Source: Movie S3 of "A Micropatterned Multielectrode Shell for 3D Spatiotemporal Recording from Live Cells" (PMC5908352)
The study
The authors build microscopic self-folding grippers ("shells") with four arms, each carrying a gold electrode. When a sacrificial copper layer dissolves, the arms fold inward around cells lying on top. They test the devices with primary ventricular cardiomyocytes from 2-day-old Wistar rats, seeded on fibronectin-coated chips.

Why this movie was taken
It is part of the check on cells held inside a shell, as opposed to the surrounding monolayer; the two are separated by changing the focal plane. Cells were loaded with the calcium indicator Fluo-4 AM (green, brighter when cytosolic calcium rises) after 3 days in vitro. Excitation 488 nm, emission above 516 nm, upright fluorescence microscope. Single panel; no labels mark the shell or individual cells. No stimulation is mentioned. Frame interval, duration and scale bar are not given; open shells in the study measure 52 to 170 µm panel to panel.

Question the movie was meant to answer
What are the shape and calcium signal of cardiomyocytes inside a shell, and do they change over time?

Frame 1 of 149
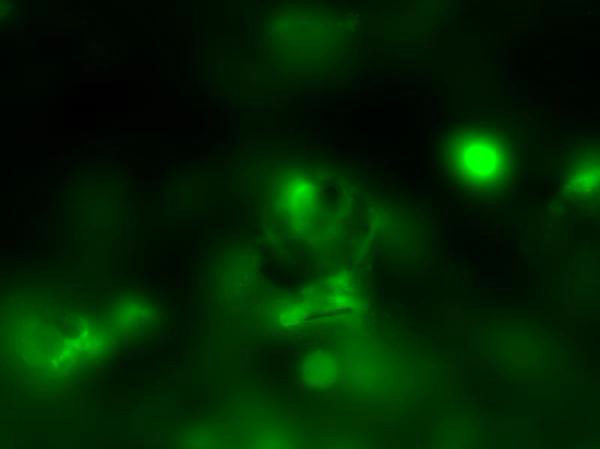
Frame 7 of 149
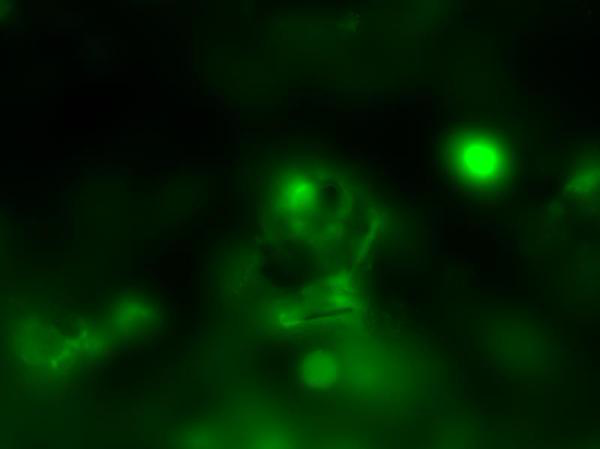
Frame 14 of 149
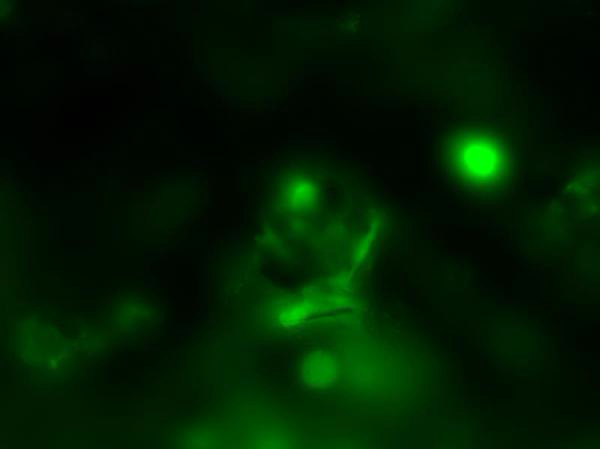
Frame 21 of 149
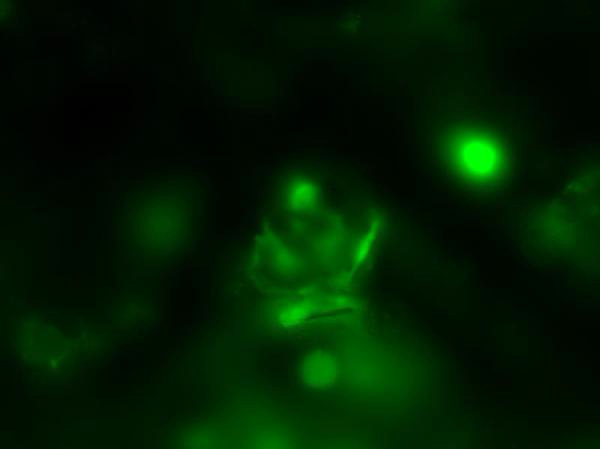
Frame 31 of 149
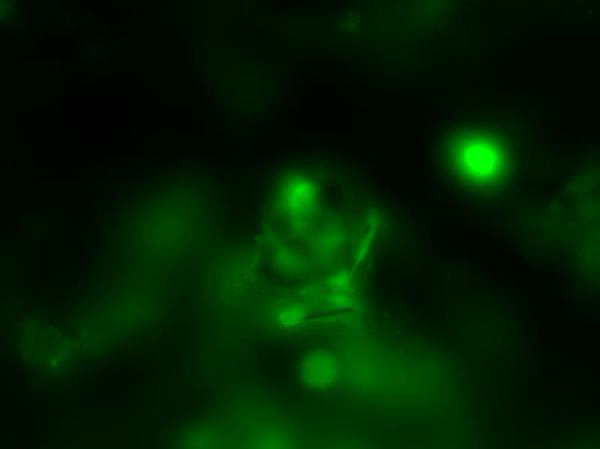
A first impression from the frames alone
Slow, asynchronous calcium waves without a common beat or visible contraction, inside and outside the shell. Frames: neighbouring regions rise and clear many frames apart, with fronts advancing over several frames, while the enclosed mass keeps its outline. Established: a conducted action potential raises calcium nearly everywhere in a cardiomyocyte at once and triggers contraction. Inference: the signals look more like store-driven release than coordinated beating. Candidates are overloaded, poorly coupled myocytes, or non-myocytes such as cardiac fibroblasts making IP3-driven waves. If the responding cells are fibroblasts, the movie does not test what it was taken to test. The pattern is also present outside the shell, so confinement alone cannot explain it.

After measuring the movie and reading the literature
Shell movie shows drifting calcium waves, not beats
In the one movie meant to show normal heart-cell activity inside a tiny folded device, patches of cells light up at different times, with slow waves creeping between neighbouring patches and no whole-field beat, whereas in the study's other calcium movie the whole sheet flashes together.

Movie S3 is offered as evidence that heart cells held in a folded shell keep typical calcium transients. The pixels show lively calcium activity, but no heartbeat. This rests on one movie of one shell, and no pacing, drug or cell stain is available.

In Movie S2 from the same study, 940 and 941 of 941 analysed tiles rise together at the two beats. In S3, no 3-frame window holds the starts of more than 78 of 770 tiles, or 13 of 48 inside the shell. A common component of 2% would have been seen, so undersampling of a normal beat is excluded.

The activity is locally ordered: 1,024 of 1,205 local fits show a moving front, against 92 after shuffling, though overlap and blur help. Nearby patches start together more often than chance up to about 90 pixels, and distant ones do not. Inside the shell this link is lost beyond 60 pixels, so no shell-wide wave is shown. Most groups are small; 13 of 44 span a shell width or more, taking 7-37 frames, comparable with one transient. At the conduction velocity measured electrically in the paper, that transient would last under about a millisecond. Normal conduction therefore cannot explain those 13 groups, whatever the frame interval (inference).

The first reader's observation holds, and the interpretation holds in part. Relative rise is slower than in S2 for 1,261 of 1,345 events, yet 3 of 16 pixel-level transients, all at the shell foot, rise as steeply. Slow calcium waves between poorly coupled cells are the best reading, at about 70%; slow excitation wavelets or independent firing remain. Mechanism and cell type are untested. Asynchrony exists outside the shell, so confinement is not the sole cause, but event count, rise and amplitude differ inside and a modifying effect is open. Bulk shell motion like that in S4 is absent; two patches show repeatable sub-pixel shifts that may be brightness effects or real shortening.

The text read and Figures 2, 4, 5 and 6 neither describe nor plot the asynchrony. Related waves and wavelets are known in stressed or injured cardiac preparations, so only the setting is new. The narrow consequence is that this movie supports living, calcium-cycling cells, but not coordinated beating in the imaged area. It does not contradict the separate electrical recordings. Pacing, a known frame interval and troponin/vimentin staining would settle the rest.

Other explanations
1. Slow wandering excitation wavelets in a nearly uncoupled myocyte layer, about 18%. For: steep upstrokes in 3 of 16 pixel-level transients, groups that cross large areas (13 of 44); similar patterns induced in neonatal rat layers (PMC11351629). Against: slow relative rise in most events, no bulk motion. No voltage test is possible. 
2. Independent firing of uncoupled cells, about 8%. For: 350 of 770 tiles fire once; in-shell coupling vanishes beyond 60 px. Against: coupling above shuffled at 40-90 px overall, though blur contributes. 
3. Normal synchronous beating distorted by undersampling, about 1%. Against: any common component is under about 2%. 
4. Focus, drift, bleaching or display artefact, about 1%. Against: static disc, stable edges. The field mean falls from 36 to 27, which cannot make local transients. 
5. Confinement as sole cause, about 2%. Against: 722 outside tiles show the same asynchrony. A modifying effect is possible, since event count, rise and amplitude differ inside, but blur and mixed tiles confound this. 
Stress from dye, light, cooling or copper as upstream cause: untested.

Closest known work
Nearest opened: PMC11351629, neonatal rat monolayers with Fluo-4, slowed waves, multiple wavelets and nearly absent contraction under low osmolality. Same: preparation type, dye, loss of one common wavefront with little contraction. Differs: imposed stress, tissue scale. PMC7771078 (opened): embryonic rat cardiac cells, Fluo-4, slow cell-to-cell spread at 4-9 um/s in myocytes with temporary loss of contractility; rapid and transient in fibroblasts. Differs: one triggered spread after laser killing. PMC9842683 (opened): asynchronous overload waves at 117.8 um/s. Differs: whole heart, waves stay in each cell, visible contraction. Abstract only: PMC4452796, reentry and instability in neonatal rat layers; PMC10750190, spontaneous intercellular waves in a rat kidney line. What is left as new is only the setting: recurrent, unprovoked asynchronous waves in one published shell movie labelled as typical transients.

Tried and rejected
Slow upstroke as proof of store release: not accepted, because 3 of 16 pixel-level transients are as steep as S2 and blur slows tile averages. A wave crossing the whole shell interior: not shown, coupling inside ends below 60 px. Waves passing through the shell wall: 6 of 13 groups touching the shell box include outside tiles, but out-of-focus overlap in one plane makes this uninterpretable. Asynchronous activity in S2 between beats: at most about 0.1% of pixels pass threshold. Frame interval: only image files available. Local contraction from small patches: unreliable where brightness changes, up to 2.2 px false shift on a thin bar. My earlier statement that inside and outside are alike is narrowed to asynchrony and width.

